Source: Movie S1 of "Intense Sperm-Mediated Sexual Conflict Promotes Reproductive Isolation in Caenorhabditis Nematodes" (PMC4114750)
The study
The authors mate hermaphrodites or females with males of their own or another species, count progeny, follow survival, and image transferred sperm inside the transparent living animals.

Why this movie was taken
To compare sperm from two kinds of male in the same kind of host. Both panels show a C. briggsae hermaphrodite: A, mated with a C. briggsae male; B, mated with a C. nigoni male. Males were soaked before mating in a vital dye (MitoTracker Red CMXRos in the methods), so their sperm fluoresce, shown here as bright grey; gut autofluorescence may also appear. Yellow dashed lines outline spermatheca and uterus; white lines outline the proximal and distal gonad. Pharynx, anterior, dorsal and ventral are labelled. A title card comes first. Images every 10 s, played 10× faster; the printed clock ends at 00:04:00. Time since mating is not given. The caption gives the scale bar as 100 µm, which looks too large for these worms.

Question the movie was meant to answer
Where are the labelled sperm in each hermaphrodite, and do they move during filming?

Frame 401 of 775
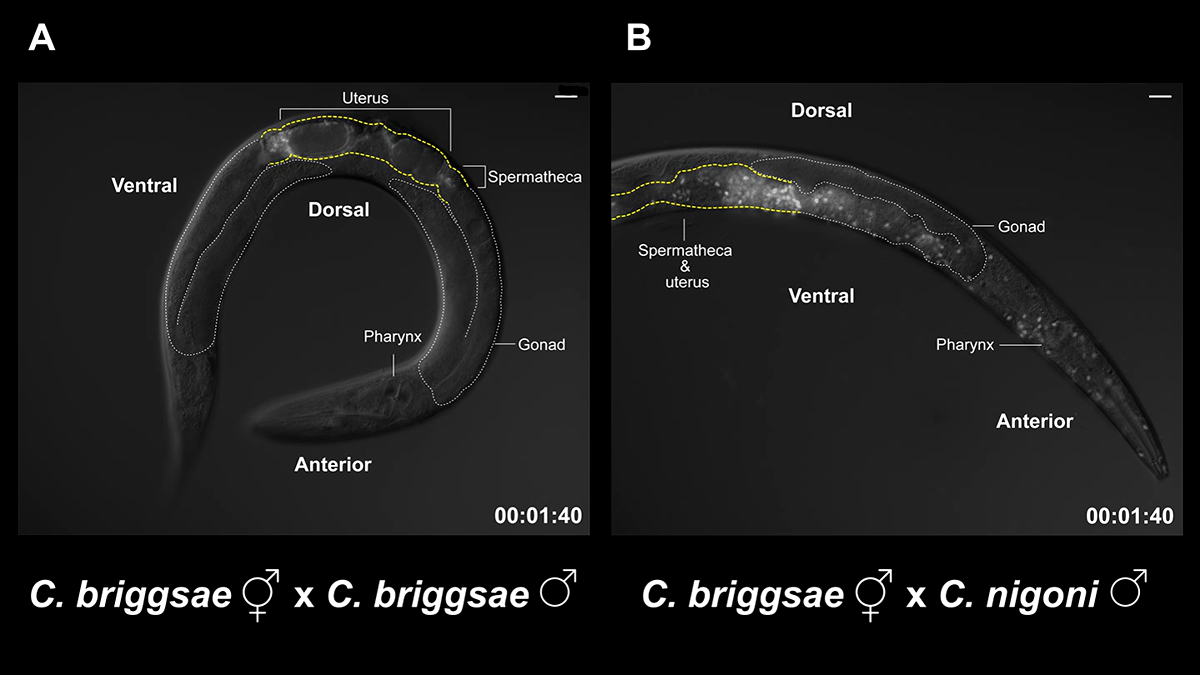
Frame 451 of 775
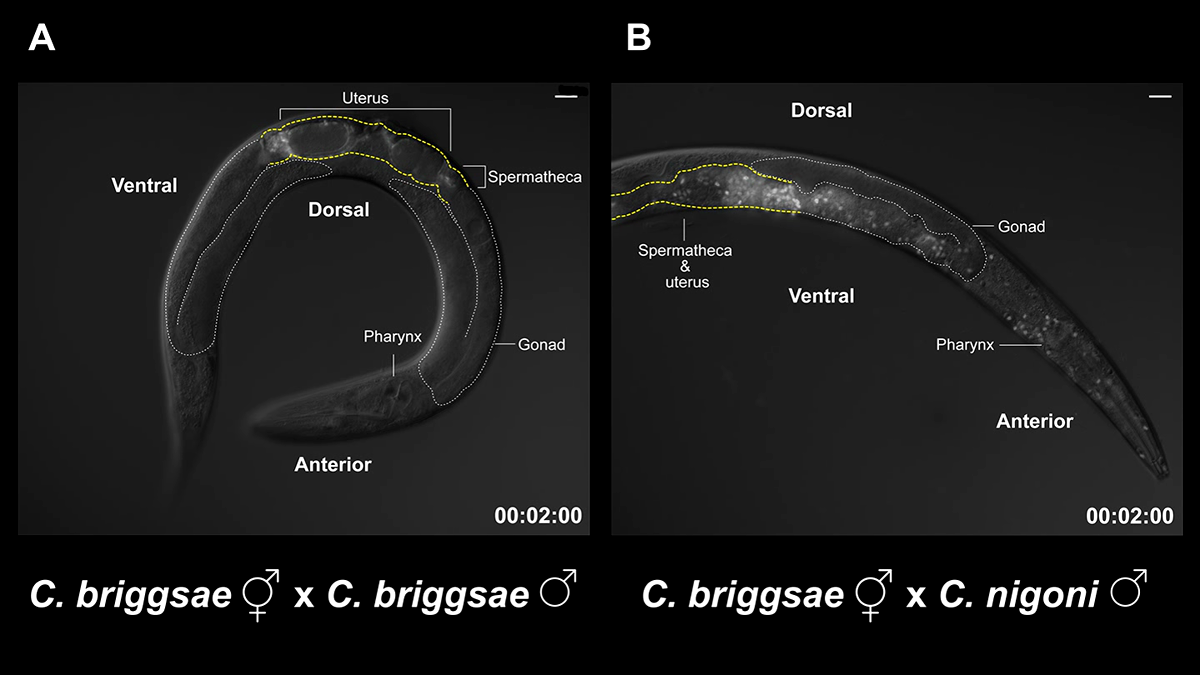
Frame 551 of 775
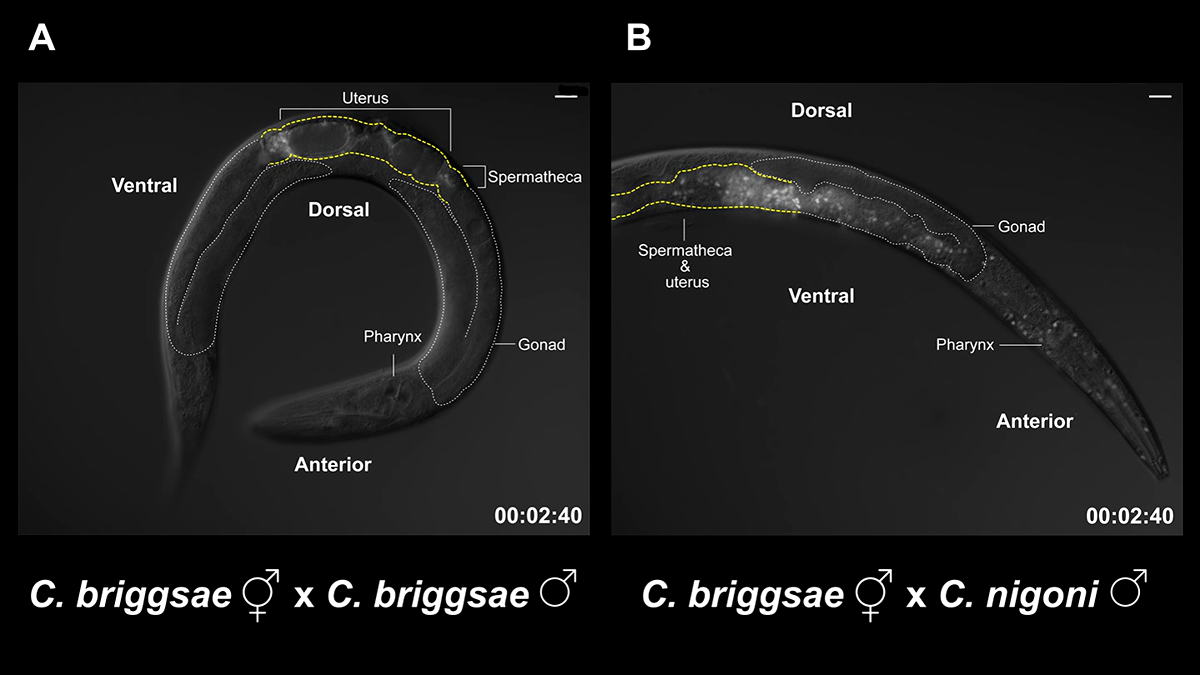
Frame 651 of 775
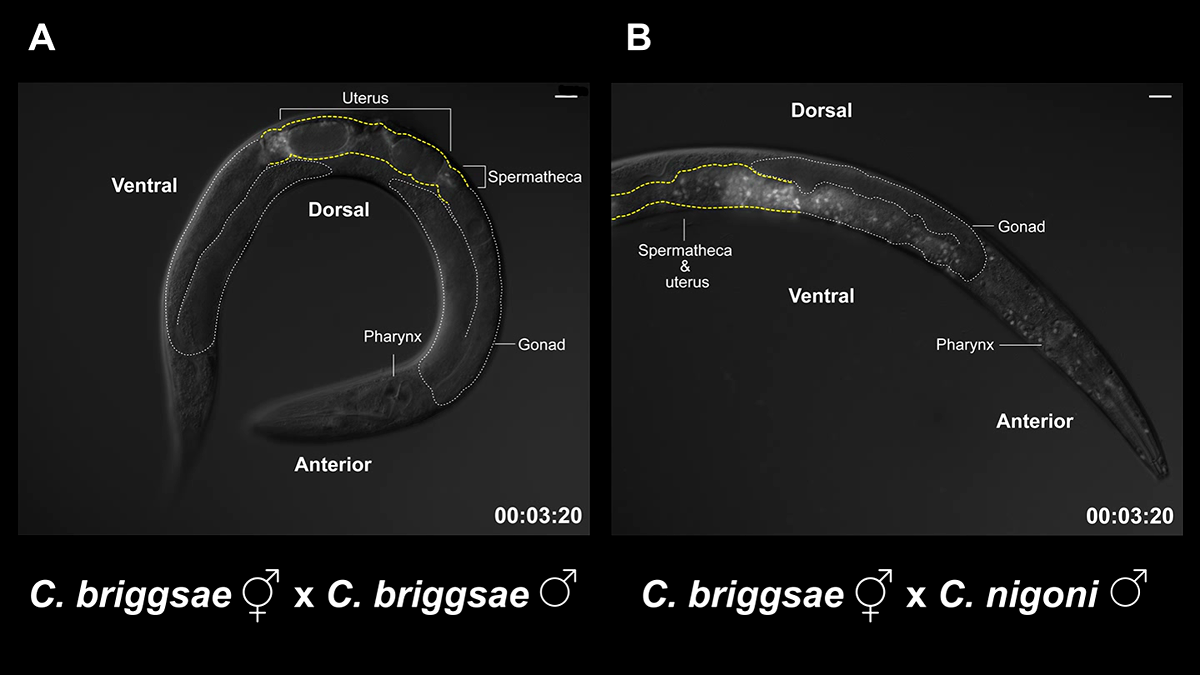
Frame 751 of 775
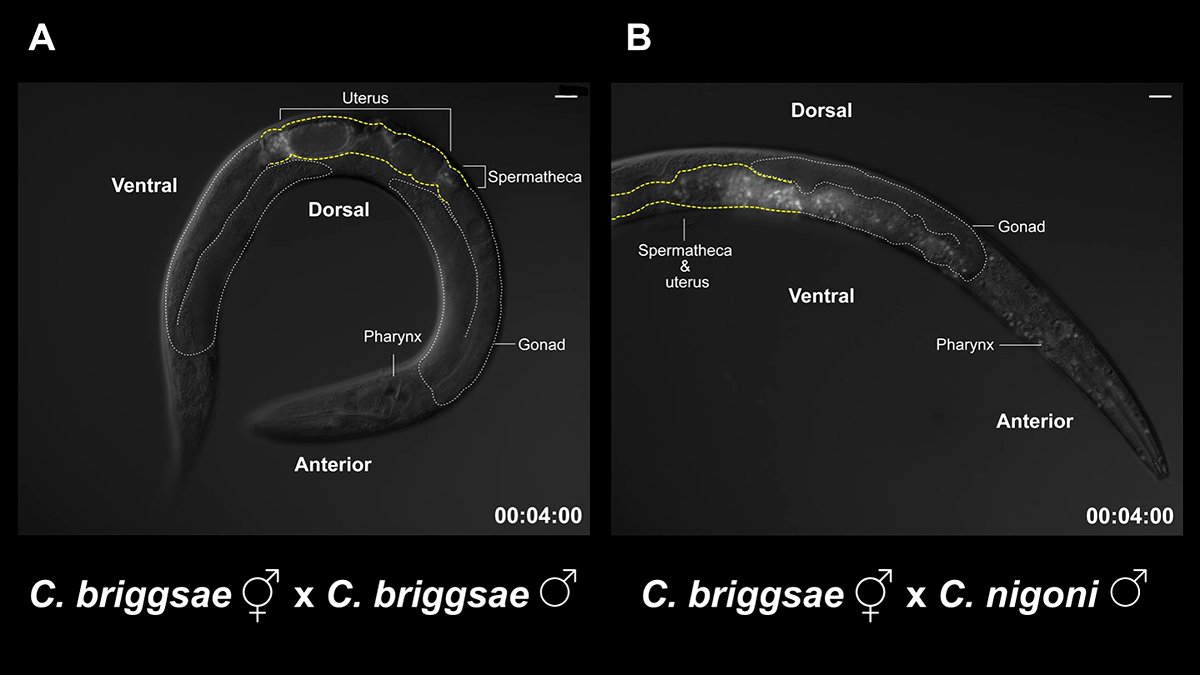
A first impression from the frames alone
A C. nigoni sperm moves from inside the gonad outline to outside it. Seen: one MitoTracker-labelled sperm crosses the bend in same-direction steps, reaches the drawn outline at 2:40, lies just beyond it at 2:50 beside a sperm that has not moved, then slides dorsally out of focus by 3:20. Established: heterospecific sperm are reported to breach the gonad and enter the body cavity. Inference: this may be an escape in progress, which is rarely recorded as a single-cell path. It does not pause obviously at the outline, so either the wall was already open there or the sperm was crawling over the outer surface all along. The outline is hand drawn and the view is one focal plane.

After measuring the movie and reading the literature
Stray sperm crosses the gonad's drawn edge
One foreign sperm crawls across the bend of the worm's gonad and ends just beyond its drawn edge, but it had already been at that edge a minute earlier and changed focus on the way, so the film cannot tell whether it broke out or crawled over the surface.

Nothing in this movie can say which side of the gonad wall a sperm is on: there is one focal plane, a hand-drawn outline and no wall marker. With that first, here is what is there.

When a C. nigoni male mates with a C. briggsae hermaphrodite, his crawling sperm leave the spermatheca, invade the ovary and sometimes reach the body cavity. The first reader thought one sperm was caught escaping at the gonad bend. The movement is real. The sperm goes from 9.7 px inside the outline at 130-140 s, to the line at 160 s, to 2.4-3.5 px outside at 170-200 s, then fades. It does not slow; it moves at about 28 um/min there, on a scale read from Fig 4F. Drift at the bend is 1-2 px, too small for the path but comparable to the overshoot.

Its earlier path changes the meaning. At 80-90 s it was already at the ventral edge of the same bend, so it crosses a chord from edge to edge. It is sharp at both edges and blurred between, and this is not a fitting error. That fits crawling over a curved surface, but movement in depth inside the gonad would do the same, and 32 pooled detections show no general link between blur and the edge. Its origin before 80 s could not be linked.

Of 4 moving sperm followed by hand, 2 cross the outline clearly, 1 stops within 1.7 px and 1 crawls outside throughout. The second crosser reaches 8-9 px outside and is the better exit candidate. In the conspecific control, no label appears outside uterus and spermatheca in 24 of 24 steps. Movie S2 shows a sperm crawling transversely around the distal gonad, without an exit.

The source paper already reports the biology: body-cavity sperm in 7% of such hermaphrodites, citing this movie, a still of what appears to be this animal in Fig 4F, and basement-membrane breach by amoeboid movement. Figs 3, 5, 7, S1, S5 and Table S1 add no crossing path. Two later papers repeat the claim of exit. Left as new are only the crossing tracks themselves.

I put about 50% on crawling around or over the bend, 30% on a true exit, 17% on a tight or misplaced outline and 3% on tracking or drift. A three-dimensional series with a labelled basement membrane would decide it.

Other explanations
(a) True exit from the interior, through a gap already present or made quickly: about 30%. For: the paper reports breach and body-cavity sperm; many sperm are inside this gonad; Q ends 8-9 px (about 7 um) beyond the line; depth change inside the gonad would also give P's blur. Against: P was already at the edge 70 s earlier and ends only about 2-3 um beyond the line. (b) Sperm stays under the sheath and the hand-drawn line is a few px tight or misregistered: about 17%. For: overshoot 2.4-3.5 px; R also stops within 1.7 px; DIC/outline may be one still. Against: haze drift at the bend only about 1-2 px; Q goes too far for this. (c) Drift or identity swap makes the path: about 3%. Against: P is isolated at 110-150 s. For: it is close to N at 170-180 s.

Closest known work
Nearest: PMC4114750 (opened; the source): same cross and same movie, breach and amoeboid migration to the body cavity stated, one sperm path within the distal gonad. Left as new: only the measured outline-crossing tracks of 2 sperm in one animal, with the wall side undecided. PMC6288822 (opened, passages): region scoring of ectopic C. nigoni sperm, including soma outside the gonad; severity 46% among invaded wild-type C. elegans; no single-cell exit path in the passages read. PMC4114837 (opened, passages; primer): says ectopic sperm occasionally cross a basement membrane and escape the gonad; no crossing path in the passages read. PMC3561059 and PMC5490939 (not opened; titles and openings only): sperm guidance in the C. elegans tract.

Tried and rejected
Drift as the cause of the path: rejected for P's roughly 40 px path, not for the final 2-3.5 px. Fit bias from outline dots: rejected (synthetic sigma 1.55 recovered as 1.54-1.56 at 7 positions). General focus-versus-edge relation in the bend: looked for and not found (n=32); this counts against using blur alone as proof of surface crawling. Linking P before 80 s: failed. Whether the DIC is a single still: not settled. Outline distances after re-detection are unusable for N, and slightly affected for P at 170-180 s, because a bright non-outline point at 991,258 was picked up; a check values kept there. Earlier S distances corrected by a check. Five searches of titles and abstracts (28-30 include six queries in all) found no track across the gonad wall; they cannot show that none exists.

